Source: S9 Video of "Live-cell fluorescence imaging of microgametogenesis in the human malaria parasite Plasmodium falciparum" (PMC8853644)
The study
The authors develop a live-imaging workflow for male gamete formation in P. falciparum, alternating brightfield, 2D fluorescence and 3D fluorescence over time. Mature (stage V) gametocytes of strain NF54, grown in human red blood cells, are activated by adding them to xanthurenic-acid-containing ookinete medium at room temperature (about 21°C). The workflow is also used to test inhibitors.

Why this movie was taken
It is one of two brightfield examples of exflagellation, the last stage, in which male gametes are released from the parent cell, from about 15 min after activation. No drug is mentioned for this movie. It is a single panel, a single Z-slice over time, in greyscale transmitted light; no fluorescent marker is shown. Widefield microscope, 100x 1.4 NA oil objective, no delay between frames. 77 frames, 296 by 296 pixels. The frame interval, exact time after activation and scale are not given, and no clock, scale bar or labels are visible in the two frames supplied.

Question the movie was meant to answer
What can be seen in brightfield of the shape and movement of the parasite and its gametes during this stage?

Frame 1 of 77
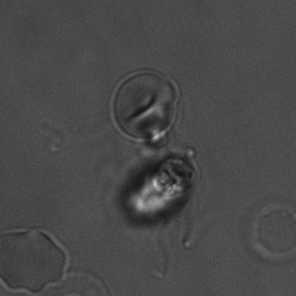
The male gametocyte has already begun exflagellation: thin filaments, most likely emerging gametes, extend well beyond its thick, refractile body. Two run away from the far side of the body. One ends in a bright tip; the other seems to double back in a hairpin, with its bright point at the bend. On the opposite side a fainter filament reaches out from beside the neighbouring red cell and ends in a tight hook with a bright bead. A further thin line curves along the flank from a bead on the parent's rounded end. A still frame cannot show whether they are beating, or whether each is still attached.

From other work, the temperature drop and xanthurenic acid trigger cGMP and calcium signalling in the mature gametocyte (PMC7145802). Within about 15 minutes, it replicates its genome three times, from 1N to 8N, builds axonemes in its cytoplasm and escapes its host red cell. Up to eight gametes then emerge, each ideally carrying an axoneme and a haploid nucleus (PMC10719364). Dynein-driven axoneme bending powers their exit and their later search for a female gamete.

No host-cell outline is evident around this parasite, consistent with completed egress. The coarse granules inside probably include haemozoin, the crystalline waste of haemoglobin digestion, but brightfield cannot identify DNA or axonemes. A neighbouring red cell is creased and distorted on the side facing the parasite, perhaps because a gamete is tugging it or the two adhere. The movie can now test how the gametes move, whether they detach and how their beating affects the parent body.

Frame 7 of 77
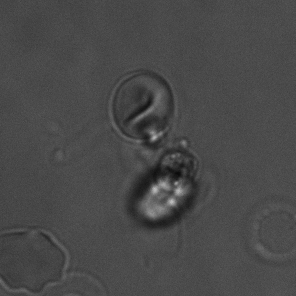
The gametes are actively beating while apparently still tethered to the parent cell. One far-side filament curls close to the body and reaches out again, while the hairpin one is drawn up against the flank and opens into a broad arc beside it. Both take a new shape in almost every frame. That is the whip-like bending expected of dynein-driven axonemes, rather than passive drift, though without a frame interval no beat frequency can be given. The gamete on the opposite side unrolls its hook into a wave and coils again, and at its most extended can be traced back toward the junction between parasite and red cell. None visibly swims free; filaments that fade may simply leave the focal plane.

The parent body swings and its granules rearrange, most clearly toward the end of the interval. It is probably being rocked or rolled by the beating, though internal stirring could contribute. The adjoining red cell shifts and changes outline while distant red cells stay still, which supports mechanical coupling to the parasite. The bead and the thin line beside it keep to the parent's rounded end, so that line is either a gamete held close there or a fold of membrane.

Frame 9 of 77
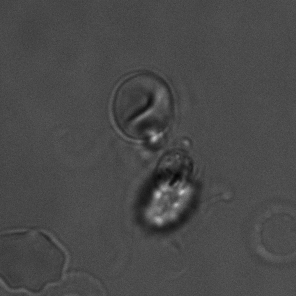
The tethered gametes keep beating, and one now reaches sideways from the parent's flank. A faint loop lies close to that flank at first, then a thin filament extends well clear of the body and ends in a small bright tip. A far-side filament is visible at the same time as the loop, so this is probably the former hairpin gamete unbending rather than the far-side one swinging round. The tip could be a tight bend or a blob of membrane or cytoplasm; brightfield cannot say. The gamete on the opposite side fades, more likely from leaving focus than from release.

The parent's free end swings while the end near the red cell moves much less, as if the body pivots there under uneven pull. The bright granules shift too, consistent with the body tilting or rolling. The red cell barely changes, so this bout passes little force to it.

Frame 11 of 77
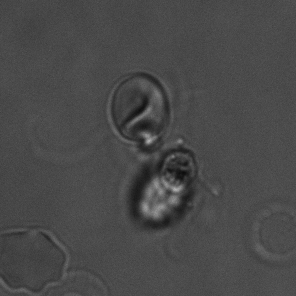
At least three tethered gametes are now probably beating out of step. The lateral gamete sweeps from roughly straight out to a backward slant, and its visible base now traces to the shoulder of the rounded end nearest the red cell. Meanwhile the far-side gamete unbends into a long curve and then shows only as a short, faint hook, so these two are very probably separate. On the opposite side a broad, blurred arc strengthens and widens, which supports the earlier view that this gamete had left focus, not detached.

The uneven pull probably tips the parent: its rounded end comes into sharper focus, with a distinct rim around dark granules that may be haemozoin, while the whole body swings toward the opposite flank. A second cell overlapping the body could also give that rim. The adjoining red cell is dragged the same way by a little over half as far, roughly a fifteenth of its own width, while distant cells stay put. The contact therefore now passes on a good part of the pull. No gamete is seen to break free.

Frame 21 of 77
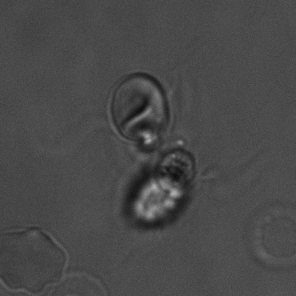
The lateral gamete makes its widest excursion so far, and still appears tethered. It folds close to the parent's flank, shows as a hooked curve beside it, then straightens sideways to most of a body length, ending in a rounded tip. Next, only a short stub and a separate hook stay sharp. That gap most likely means the middle of a three-dimensional bend left focus, although detachment or a second gamete cannot be excluded. By the end, a short forked stub and a long, faint line suggest two filaments crossing.

Other faint filaments now run alongside the red cell, while traces persist opposite and beyond the far end. Four or more gametes may therefore be beating, but no sure count is possible.

The combined pull jerks the parent from side to side: early on it shifts toward the opposite flank, springs back past its starting place and shifts away again in successive frames. The red cell follows the first two jerks, returning almost exactly to its place, but not the third, so the contact passes on some pulls and absorbs others. The small bead at the rounded end moves less than the parent, so it is probably membrane or cytoplasm rather than a beating gamete's tip. The granules shift within the rounded end, whose inner rim weakens, as tilting would produce.

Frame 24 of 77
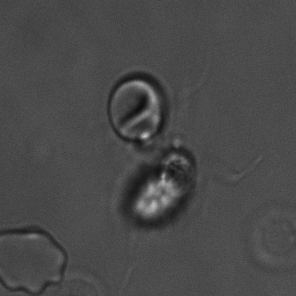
At least three gametes are still bending independently, and the lateral one is probably still tethered. Its short stub at the parent's shoulder fades, while the outer filament sharpens into a shallow curve and then a tighter bend. A gap separates it from the parent, but it stays in the same area instead of travelling away, and the focal plane shifts as it sharpens. The missing near part is therefore probably out of focus. Active bending here fits a working axoneme; steady travel away from the parent would be the evidence for detachment, and none is seen.

Another gamete comes into view beyond the far end, and a third shows as a long wavy line past the red cell. The broad arc on the opposite side fades.

The focal plane shifts in this interval, since even distant red cells change their edge contrast. The adjoining red cell's apparent rounding and the parent's altered granules are therefore weak evidence of pulling or internal rearrangement. The parent otherwise stays in place, with no clear sign that its body is being used up.

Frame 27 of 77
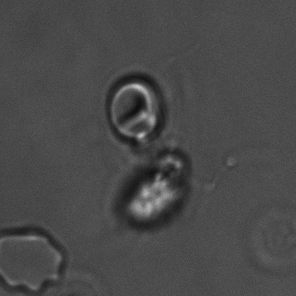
The lateral gamete is probably still tethered and beating. As more of it comes into focus, its near part traces back almost to the parent's shoulder. It then forms an S-shaped wave and finally a zigzag running from the flank to a bright bead. Several bends at once fit an axoneme bending along its length, but bend direction and beat rate cannot be read without a frame interval.

A faint arc appears to continue beyond the bead, so the bead may not be the tip. It could be a steep turn through the focal plane, a membrane or cytoplasmic bulge, or another gamete crossing.

Gametes beside the red cell and beyond the far end also come and go. The parent and adjoining red cell shift slightly together, more than distant cells, which fits a weak pull through their contact; some focus drift remains. No release is seen.

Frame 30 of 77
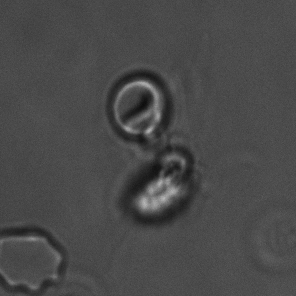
The gametes keep beating on their tether, and their combined pull probably now jolts the parent and the adjoining red cell together. Both stay nearly still at first, then shift toward the lateral gamete's side in the last step while the distant crenated red cell holds its place, stronger evidence of mechanical coupling than before. The red cell also looks rounder and loses much of the bright fold on its flank, so it may have tilted or been relieved of strain.

The lateral gamete's zigzag opens into a smoother, fainter S-curve, then mostly fades, probably by leaving focus. Its bead softens and disappears with the bend, which favours a steep turn through the focal plane over a fixed membrane or cytoplasmic bulge.

Past the red cell, another filament segment appears progressively farther out, then gives way to a faint, straighter line; this could be a gamete unbending or different parts entering focus. A faint line also appears beyond the parent's far end. Release is still not shown.

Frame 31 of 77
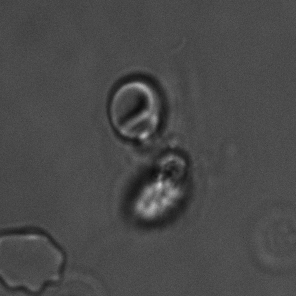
The parent and its adjoining red cell recoil from their last jolt, as a tethered pair would when the gametes' pull changes direction. The red cell shifts back, away from the lateral gamete's side, and the parent's rounded end follows by less, while the distant crenated cell holds its place. The red cell also becomes more egg-shaped and narrows toward the junction. Its rounding was therefore a passing tilt or relief of strain, not lasting recovery.

The parent's far end moves little and its granules regroup into a broader patch, so the body probably rolled slightly; stirring inside is possible.

Past the red cell, a short curved segment replaces the faint straight line, fitting a gamete rebending or another part of it crossing the focal plane. With no visible link to the parent, its attachment is unknown. The lateral and far-end gametes are nearly invisible, more likely out of focus than released.

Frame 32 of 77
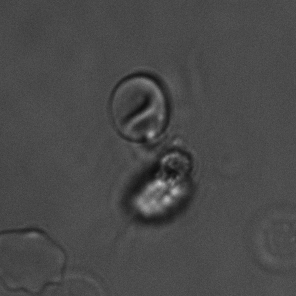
The beating gametes probably tug the parent and its adjoining red cell back toward the lateral gamete's side, reversing the last recoil. All shift the same way while the distant crenated cell keeps its position, but the red cell moves about twice as far sideways as the parent's rounded end and regains the place it held two frames ago. A pull acting only through the parent should move the parent at least as much, so a gamete lying against the red cell may be pulling on it directly. The small bead between them moves no more than the parent's end, which fits membrane or cytoplasm attached to the parent.

The red cell looks rounder, but the distant cells' edges also change contrast, so focus has shifted. That weakens my earlier reading of its rounding and narrowing as strain, and makes the parent's sharper, more separate granules poor evidence of rolling or stirring.

A faint filament, probably a gamete, reappears beyond the parent's far end, tracing back close to the body. The curved segment past the red cell disappears, leaving only vague streaks; it may have left focus. No release is shown.

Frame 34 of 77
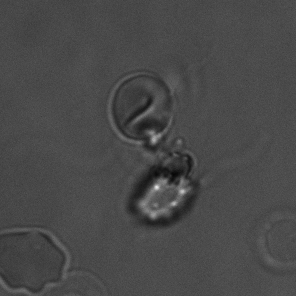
The lateral gamete is still beating and probably still tethered, and its return supports the earlier reading that it had left focus rather than been released. It first shows as a short arc at the parent's shoulder with a separate faint bead farther out. It then reads as one long, shallow curve reaching more than a body length from the flank, as if a tight bend had opened out. Its base nearly meets the parent, but the join itself is not resolved.

Past the red cell, a kinked filament sharpens briefly and blurs again, while the far-end gamete fades.

The focal plane moves strongly here, reversing the edge contrast of even the distant crenated cell. The ring of bright granules, probably haemozoin, around a grey centre may therefore be another level through the body, not clearing or stirring. The parent's far end does swing slightly toward the lateral gamete's side while the red cell barely moves, which fits pivoting near the junction.

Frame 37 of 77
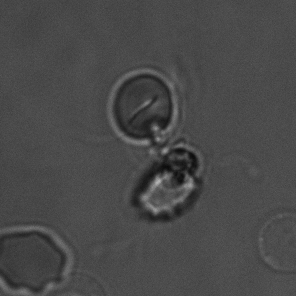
At least three gametes are still beating, and the lateral one rebends from its long, shallow reach. Only faint outer pieces of it show at first, then a low arch beside the parent's shoulder that ends near a soft bead. The bead's return after the curve flattened again suits a transient steep bend, though a second gamete or a membrane bulge remains possible. The arch does not visibly join the body, so its tether is inferred.

A hook past the red cell sharpens briefly, then blurs. Faint lines appear beside the red cell on the opposite side and beyond the parent's far end, suggesting those gametes are also still present.

The parent and the red cell are jolted together toward the lateral side in the last step, by similar amounts, while distant cells hold still, so their junction again carries the pull. Small beads now visible there could be membrane or cytoplasm linking them. Focus is still changing, so the merging bright granules and clearer rounded end do not establish internal rearrangement. No release is seen.

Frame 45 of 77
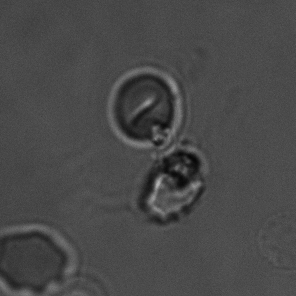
The far-end gamete now gives the clearest evidence of beating on a tether. Its near part traces to the parent's far end again and again while its outer length sweeps across, straightens, hooks at the tip and then becomes wavy. A fixed base with changing bends fits an axoneme working against an anchored end, which would waste propulsion as tugging on the body until the gamete breaks free.

The lateral gamete reappears partway through as a faint curve with a terminal hook or bead, then fades. Past the red cell another gamete lengthens into a thin wavy line and then kinks short. Late on, a blunt-tipped filament reaches out from the opposite flank, followed by several faint lines there. This may be another gamete, or the far-end one swinging round, though both are briefly visible together.

The parent turns slightly more upright and shifts a little toward the lateral side, probably under this uneven pull. The red cell first recoils from its last jolt, then late on jerks toward the lateral side while the parent hardly moves, so a gamete may be pulling on it directly. A faint, thin-walled curve hangs from the red cell beside the junction, perhaps leftover membrane linking the two cells. The beads there seem to gather on the red cell's margin, but focus drifts late, so rearrangement is uncertain. No release is seen.

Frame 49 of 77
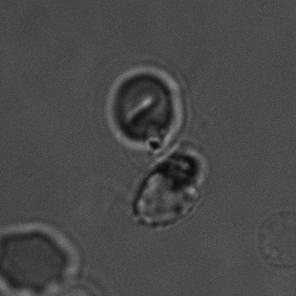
The gamete on the opposite flank is still beating and probably still tethered. Its faint lines give way to one long arc reaching well out from the parent, then to a tighter curl closer in, and finally to a barely visible hook beside the flank. Extension followed by recoiling fits active axoneme bending, although its base is not resolved. A soft blob appears farther out as the curl forms, perhaps a gamete segment out of focus; it does not establish release.

The parent's far end moves little at first, then swings toward this flank while the red cell hardly moves. This partly undoes the earlier upright turn and again fits pivoting near the junction under shifting pulls.

Focus also changes, as the pale distant cell sharpens. The parent's smoother edge and fading bright rim, and the junction beads' merging into one dark spot, may therefore show another optical level, which weakens the earlier idea that the beads gathered there. The dark granules, probably rich in haemozoin, stay concentrated at the rounded end.

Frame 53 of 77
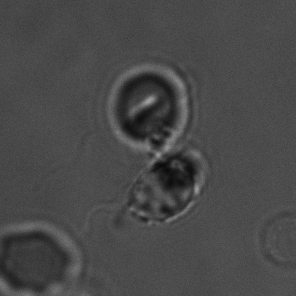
At least two gametes are now probably active on the opposite flank. The nearer one, last seen as a faint hook, gives way to a blurred blob and short lines. It then reappears as a hooked filament that lengthens from the parent's far-end corner, its base almost meeting the body. Renewed extension from much the same place fits a tethered gamete still bending, and the blob was probably a segment out of focus. Meanwhile a long, wavy filament appears farther out beside the red cell. Its several bends suggest an axoneme, but no link to the parent is visible, so it could be tethered through an unseen stretch or free.

The parent's far end swings slightly toward these gametes, while the red cell leans a little the other way late on, as two joined cells would when pulled around their contact. Focus also drifts: the pale distant cell loses its granular detail. The junction's dark spot separating into small beads again is therefore probably optical, as is the parent's changed granule pattern. No release is seen.

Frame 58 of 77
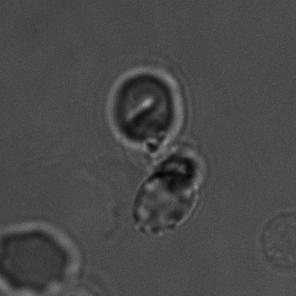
The gametes on the opposite flank keep beating, and their changing pull probably swings the parent's far end away from them, undoing its recent lean. The hooked gamete loses its clear outline and gives way to a small, tightly wavy segment beside the flank. Several faint lines then fan out from there, and finally broad arcs and a longer line lie farther out. At least two gametes are probably bending in different planes, but no base is resolved in these last shapes, so they cannot be counted or called free.

The parent turns more upright, mostly in the last step, and its far end reaches farther from the red cell. The red cell narrows toward the junction as the bright contact line there breaks into beads and faint strands. This could be adhesive membrane being stretched, while the two cells stay close together. However, the pale distant cell regains its granules, so focus has shifted too; the parent's darker, split granule cluster and smoother edge are therefore weak evidence of internal change.

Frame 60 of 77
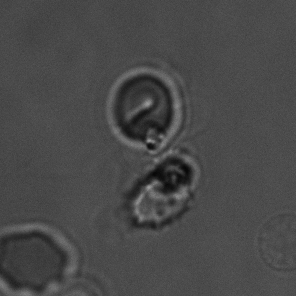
The parent's far end swings back toward the opposite flank, probably because the gametes' pull has changed direction again, undoing most of its recent upright turn. The red cell barely moves while the parent's rounded end shifts slightly the same way, so the contact still gives. Two separate structures now show at the contact. The dark spot set in the red cell's margin stays with the red cell. The smaller bead, on the parent's rounded end, shifts with the parent, as membrane or cytoplasm attached to it would.

The broad arcs on the opposite flank give way to short, blurred segments beside the far end, then to a barely visible trace, as beating gametes leaving focus would. A faint line beyond the junction on the lateral side may be the lateral gamete returning, but no base is resolved.

The pale distant cell loses its granules as focus moves, so the parent's rough dark margin, brighter interior and apparent shrinkage do not establish membrane blebbing or loss of cytoplasm. No release is seen.

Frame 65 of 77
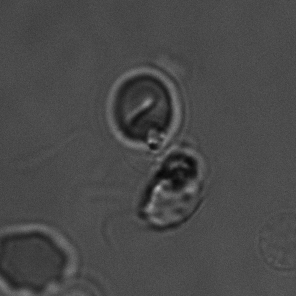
The gametes keep beating on both sides, and their shifting pull probably turns the parent upright again, reversing its recent swing toward the opposite flank. The body changes little at first, then its far end moves toward the lateral side over the last two steps, mostly in the final one, while the red cell barely shifts, so the pair still pivots near the junction.

On the lateral side, a gamete probably coils into a nearly closed loop against the red cell, then fades within two frames. So brief a ring suits a bending axoneme better than a vesicle, but no base is visible. Near the parent's far end, a dark bead with a faint tail gives way to a curved arc, perhaps one gamete rebending. Two short lines beside the opposite flank and a long, straight one farther out suggest others there.

The parent's margin smooths, but rolling or the slight focus change could explain this. No release is seen.

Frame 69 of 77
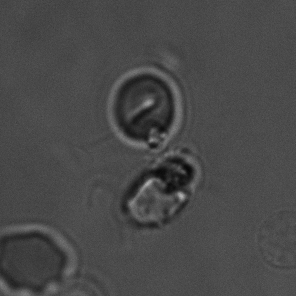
The gametes on the opposite flank keep beating, and their pull probably swings the parent's far end back toward them, undoing its recent upright turn. The body moves little at first, then tilts mostly in the last step, while the red cell stays almost still, so the pair again pivots near the junction. The dark bead stays with the red cell's margin, supporting its attachment there.

Several wavy lines first lie side by side next to this flank. They could be two or more gametes, or one blurred into fringes. They give way to a broad arc, then to a tight arch whose near end approaches the parent's far-end corner, and finally to a fainter hook farther out. This tightening fits a tethered, bending axoneme, though no join is resolved. A separate thin line appears beside the red cell late on, probably another gamete.

The parent's bright inner edge becomes smoother and its granules regroup as it tilts, so rolling is likelier than internal rearrangement. No release is seen.

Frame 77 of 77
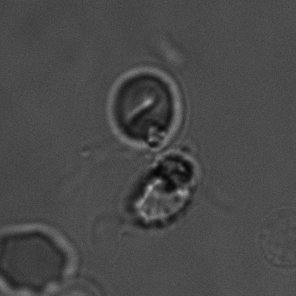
The gametes are still beating, and probably still tethered, as the movie ends. Beside the red cell on the lateral side, a loop forms and fades again; its recurrence strengthens the reading of a coiling gamete. A separate faint line stands out from the parent's shoulder through most of the interval and slants from outward to backward, probably the lateral gamete sweeping. From the far-end corner, a filament bends into a hook, then a short stalk with a bright bead, then a narrow loop. Such repeated reshaping from nearly the same base fits a held axoneme.

The gamete beside the red cell on the opposite side unfurls into a long wave traceable toward the junction, then shows as a shorter line ending in a bead. That weakens my earlier suggestion that it might be free, though the join is unresolved.

The parent's far end first leans farther toward the opposite flank, then swings to the lateral side and partly back, while the red cell stays still, consistent with shifting pulls. The body persists and no release is seen, so within this focal plane the movie ends with the gametes still beating against their parent.

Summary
From other work, an activated male gametocyte replicates its genome to 8N, assembles axonemes in its cytoplasm and escapes its red cell, then up to eight gametes emerge (PMC10719364), driven by dynein. This movie starts after emergence has begun, at about 15 minutes after activation or later. With no frame interval, times are given only as frame numbers.

Filaments, almost certainly gametes, extend from the parent in frame 1 on its far side and beside the red cell on the opposite side, and change shape almost every frame. At least three seem to bend independently by frame 11. The lateral gamete is cut off from the parent by a gap around frame 24, but before and after (frames 18, 25 and 34) it traces nearly to the parent's shoulder. The far-end gamete bends repeatedly from a nearly fixed base in frames 38–44, and gametes on the opposite flank are prominent from frame 44.

Their shifting pull probably swings the parent around its contact with a neighbouring red cell. Up to about frame 43 the red cell is often jolted too, by up to about a fifteenth of its width, while distant cells stay still. Later it hardly moves as the parent tilts back and forth. Beating continues to frame 77; the body persists and no release is shown.

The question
The movie answers this partly. It clearly shows that the gametes are long, thin and flexible, some reaching most of a body length or more, and that they form hairpins, arcs, hooks, waves and tight curls (frames 1–11, 25–27, 34, 44, 53 and 72–77). It also shows the parent as a thick, granular body that stays largely in place but is jerked and tilted repeatedly (frames 8–15 and 45–77), probably because tethered gametes pull on it.

It does not show gametes being released or swimming away. In the study's other brightfield example (S8 Video), the gametes likewise still seem tethered at the last frame. Gamete number, attachment points and beat frequency also remain unresolved, because filaments leave the single focal plane, the focus drifts and no frame interval is given. Brightfield cannot show whether each gamete carries a nucleus.

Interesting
1. The parent stays joined to one red cell throughout. A granular spot belongs to the red cell's margin, and a separate small bead sits on the parent's rounded end (frames 59–77). Red cells adhere to exflagellating males in a sialic-acid-dependent way (PMC4835847), which could anchor the parent. But a faint thin-walled curve hangs beside the junction in frames 38–44, and the fluorescence S15 Video, which appears to show the same pair of cells, has a pale sac stained by wheat germ agglutinin hanging from the red cell there. Leftover host-cell membrane is therefore a serious alternative. I am sure of the contact and unsure of its nature. Following the membrane stain from before egress, or removing surface sialic acid, would separate the two.

2. The red cell sometimes moves more than the parent (frames 30–32 and 43). A gamete lying along it may pull on it directly, instead of all force passing through the parent. Confidence is moderate, since the movement is clear but no attachment is resolved. Fast 3D imaging of labelled axonemes and red-cell membrane would test it.

3. Gametes seem to arise from the shoulder, the far-end corner and near the junction (frames 34, 44 and 74). Several exit sites could reflect where the basal bodies lie inside; in P. berghei males these were grouped on one side in some cells and on opposite sides in others (PMC10719364). Confidence is moderate, since no join is resolved. Labelled tubulin and basal bodies in the same cell would test it.

4. Dark granules stay concentrated near the rounded end (frames 1, 53 and 77). If they are haemozoin, the parent may keep this waste away from its gametes. Confidence is low, because focus changes the pattern. Polarised light with a DNA label would test it.

